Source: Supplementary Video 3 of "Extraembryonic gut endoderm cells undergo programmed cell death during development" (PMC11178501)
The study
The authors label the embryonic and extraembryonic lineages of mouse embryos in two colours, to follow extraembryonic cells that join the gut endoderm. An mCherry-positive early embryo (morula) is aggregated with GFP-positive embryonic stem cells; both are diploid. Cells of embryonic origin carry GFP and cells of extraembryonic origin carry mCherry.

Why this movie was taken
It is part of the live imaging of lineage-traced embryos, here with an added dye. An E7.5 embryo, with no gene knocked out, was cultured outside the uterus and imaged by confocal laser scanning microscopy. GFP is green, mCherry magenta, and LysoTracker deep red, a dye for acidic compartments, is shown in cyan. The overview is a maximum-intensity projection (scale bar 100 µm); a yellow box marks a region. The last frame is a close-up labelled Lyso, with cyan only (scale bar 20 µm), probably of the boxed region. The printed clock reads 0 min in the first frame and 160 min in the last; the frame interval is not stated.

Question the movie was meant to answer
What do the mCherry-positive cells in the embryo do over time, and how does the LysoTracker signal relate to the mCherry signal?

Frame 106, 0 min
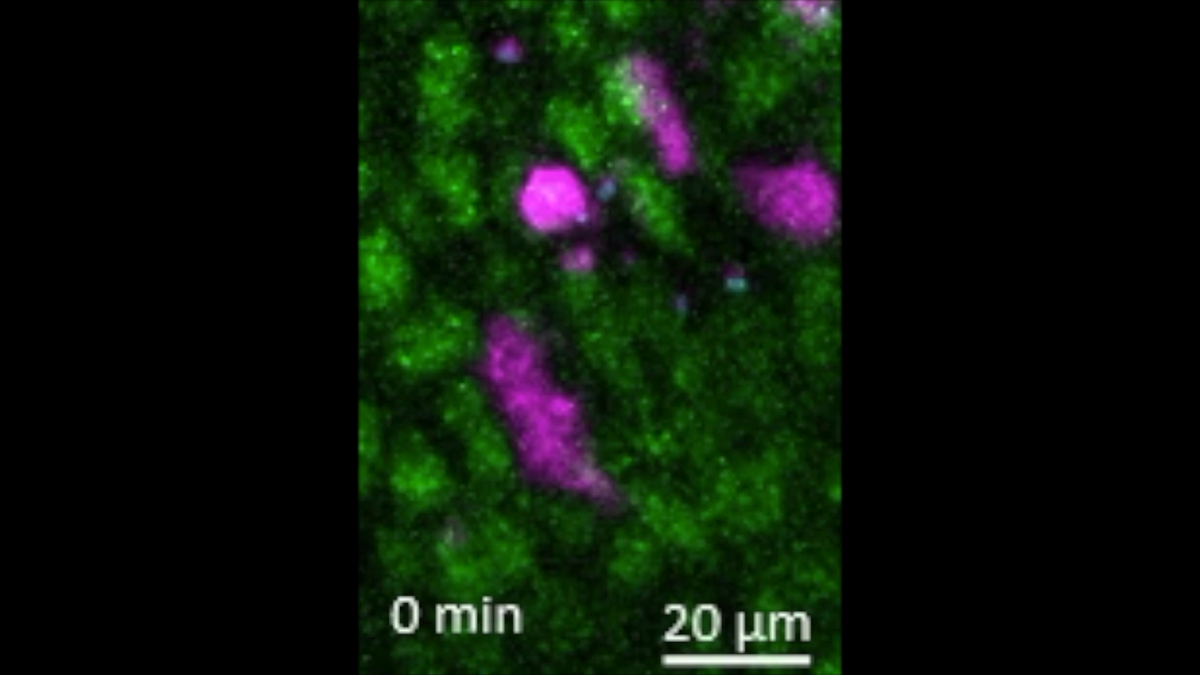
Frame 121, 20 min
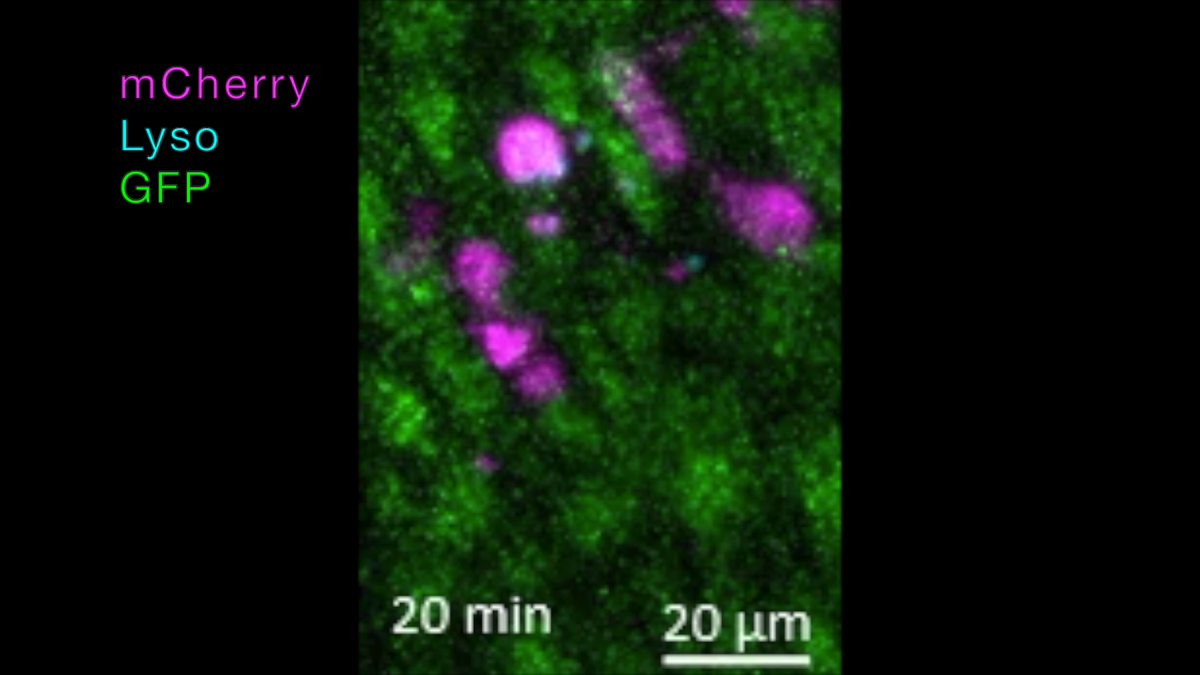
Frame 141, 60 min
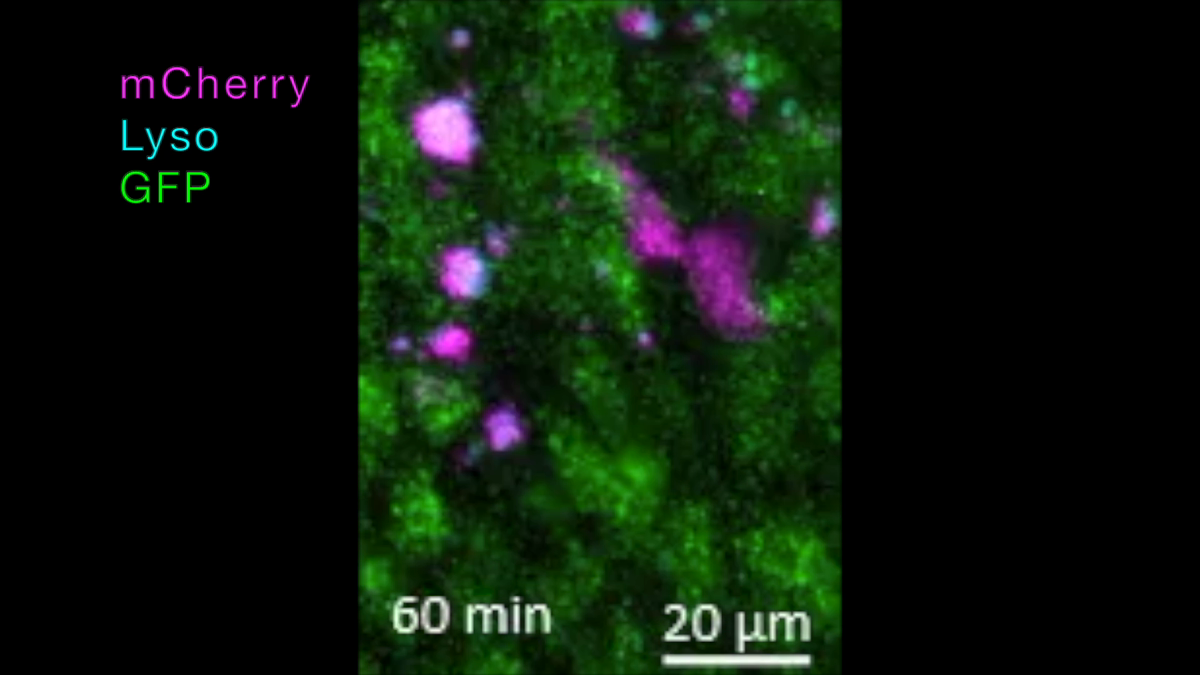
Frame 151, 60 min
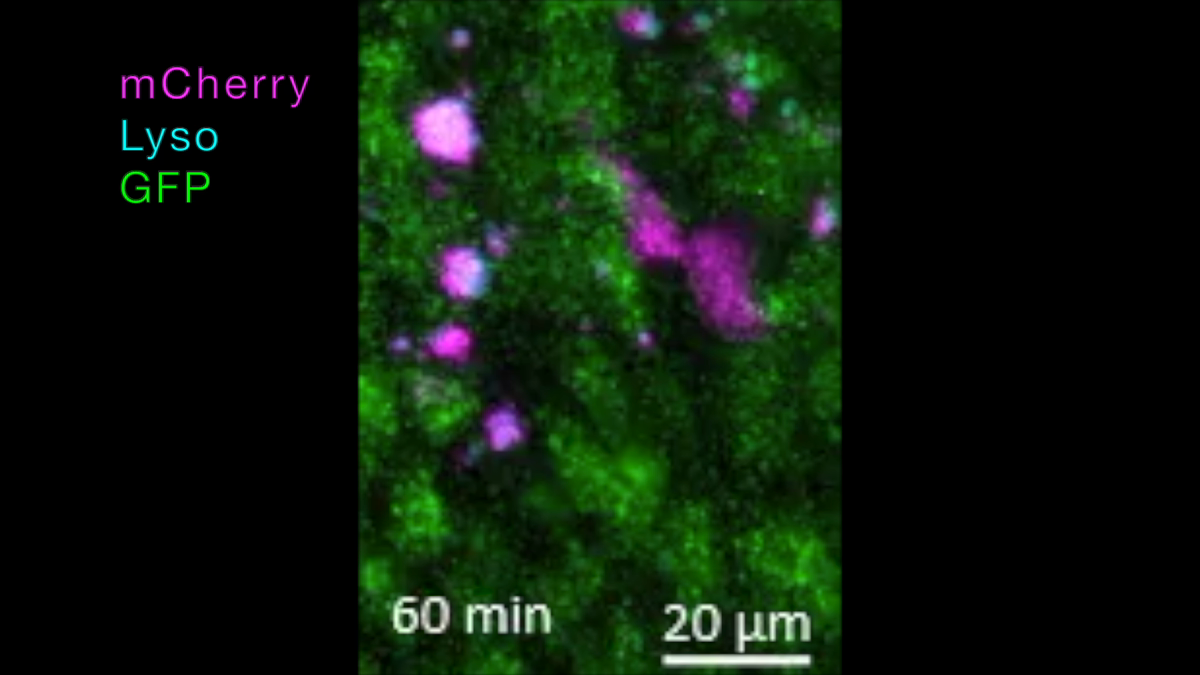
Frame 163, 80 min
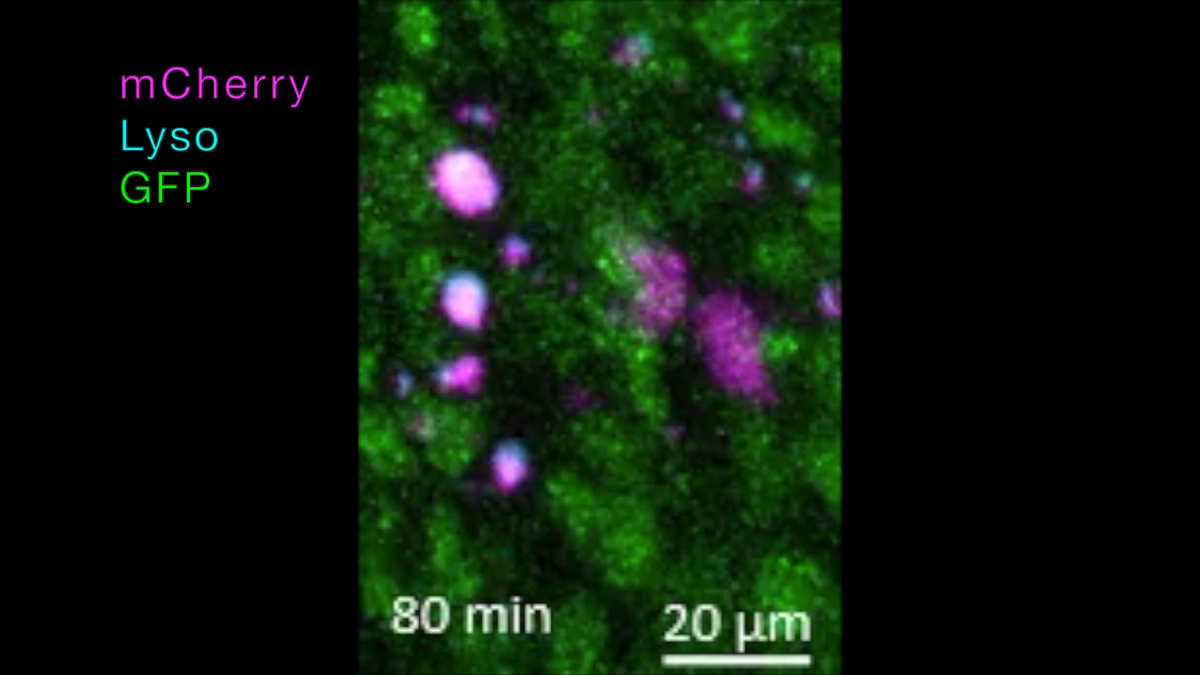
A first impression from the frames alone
Living extraembryonic cells travel roughly 35-40 µm backward past neighbouring debris. Seen: at 0 min the two whole cells lie level with or anterior to the round body; by 160 min they lie level with the lower part of the debris chain. Judged by eye against the scale bar, that is a net relative shift of about 35-40 µm, while debris and cells are only about 30-40 µm apart across the tissue. The stepwise shifts were noted, but this large one-way sum was not. Subtracting the round body's position removes whole-embryo drift. Inference: the debris may sit in a different layer or in engulfing cells that move differently, the endoderm may shear along the body axis as the foregut forms, or the living cells may migrate. If debris is carried by other cells, its final position would not mark where the cell died.

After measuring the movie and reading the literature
Cells and debris shift apart as tissue shears
Two living extraembryonic cells do end up about 38 µm further back relative to nearby debris, but the embryonic tissue around them shifts in much the same way, so most of the gap probably comes from a tissue-wide movement, or from the embryo turning under the microscope, rather than from cells crawling past debris.

Two things could not be tested: the depth of any object, and whether the embryo turned during imaging. Both need the original z-stacks.

The first reader saw two intact extraembryonic (mCherry) cells end up far behind a round body and a debris chain. That is real. Relative to the round body the two cells move 39.6 and 38.1 µm along the body axis in 160 min, mostly before 120 min; both cells and the round body can be followed at all nine time points in the merged and mCherry-only sections.

The next question is whether the living cells pass the debris or everything there moves. Embryonic GFP tissue in the box shows the same kind of difference: a few micrometres at the round body, about 20-28 µm at the pair. Across the embryo, the midline moves anteriorly by about 36 µm and both flanks posteriorly by 16-24 µm, nearly as mirror images. The box sits on the steep edge between. Subtracting the round body removes translation but not such a gradient.

Debris gives a mixed but mostly agreeing answer. Of three fragments on the pair's side, two move with the pair (+21 µm in 100 min against +17.5 for cell B; about +12 in 60 min against +16). The third, further anterior, moves only +2.9 µm where cell A moves +17. Over the whole embryo, 811 one-step links made without flow guidance follow local GFP motion (r=0.79), debris-sized objects included (308 links, r=0.72). Larger objects lead small ones by about 2 µm over the movie (p=0.025), perhaps 5 µm near the box (p=0.12). So a minor independent part, from migration or from debris in another layer, remains possible, and the measured GFP difference does not account for the full 38 µm.

The cause of the gradient is untested. A local trough fits better than a dome, and the flanks converge, which leans toward real deformation during foregut folding; a tilting concave recess would also fit.

Video 1 shows a similar midline-versus-flank differential; Video 2 does not.

The source prints the crop in Extended Data Fig. 4c but, in the passages read, does not discuss the movement. The nearest paper opened, PMC5731822, reports large, mostly coherent tissue swings with foregut formation in cardiac mesoderm. What remains is a modest caution from one embryo: where debris ends up need not be where the cell died.

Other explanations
1. Tilt or turning of a curved embryo in projection. For: mirror-symmetric motion, strongest at the midline, maximum projection of a deep object. Against: a dome fit is degenerate and poorer (R2 0.75) than a local trough (R2 0.90), motion is flat beyond about 180 px from the midline, and the flanks converge (dx about +23 left, -5 right). A concave recess that tilts would also give a trough. About 0.35.
2. Active migration of living cells past debris. For: up to about 15-20 µm not accounted for by the measured GFP flow; larger objects lead small ones slightly (p=0.025). Against: GFP and 2 of 3 neighbouring fragments move alike. As main cause about 0.08; as a minor part about 0.3.
3. Debris in another layer or in engulfing cells that move differently. For: 1 of 3 fragments lags, near the fold edge where layers overlap; small-versus-larger difference. Against: debris as a class follows GFP (n=308, r=0.72). As main cause about 0.1.
4. Tracking or splice error. Against: merged and mCherry-only sections agree at all 9 time points. About 0.02.

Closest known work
PMC5731822 (passages opened) is nearest: live mouse embryos from E7.5; the cardiac crescent swings ventrally with foregut pocket formation while relative positions stay mostly coherent, and splanchnic mesoderm later slides over endoderm. Same: large tissue motion around the forming foregut. Differs: mesoderm, no endoderm debris. Left as new: only the measured gradient across this endoderm region and its consequence for debris position.
PMC11178501 (opened): source; same frames, no motion analysis seen.
PMC3398925 (opened): mouse endoderm fate map by DiI, end points only.
PMC10690059 (opened): chick hindgut endoderm flow under contractile gradients.
PMC5450328 (opened): Hex-tdTomato endoderm reporter; live imaging of AVE migration, earlier stage.
PMC3704669 (abstract only): light-sheet tracking in mouse gastrulation.

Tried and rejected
Wide-search GFP matching in the close-up was ambiguous and included columns outside the image; not used. The masked version gave -5 to 0 µm on the debris side and +28 to +30 µm on the pair's side, but many matches jumped, so it is not counted as evidence. The first smoothed flow under-predicted the gradient (round +12, A +23, B +30 px). Flow-guided object links (69 full tracks, r=0.93) favour agreement; replaced by zero-prior links. Dome fit degenerate. Automatic debris tracking in the close-up kept 3 tracks only.

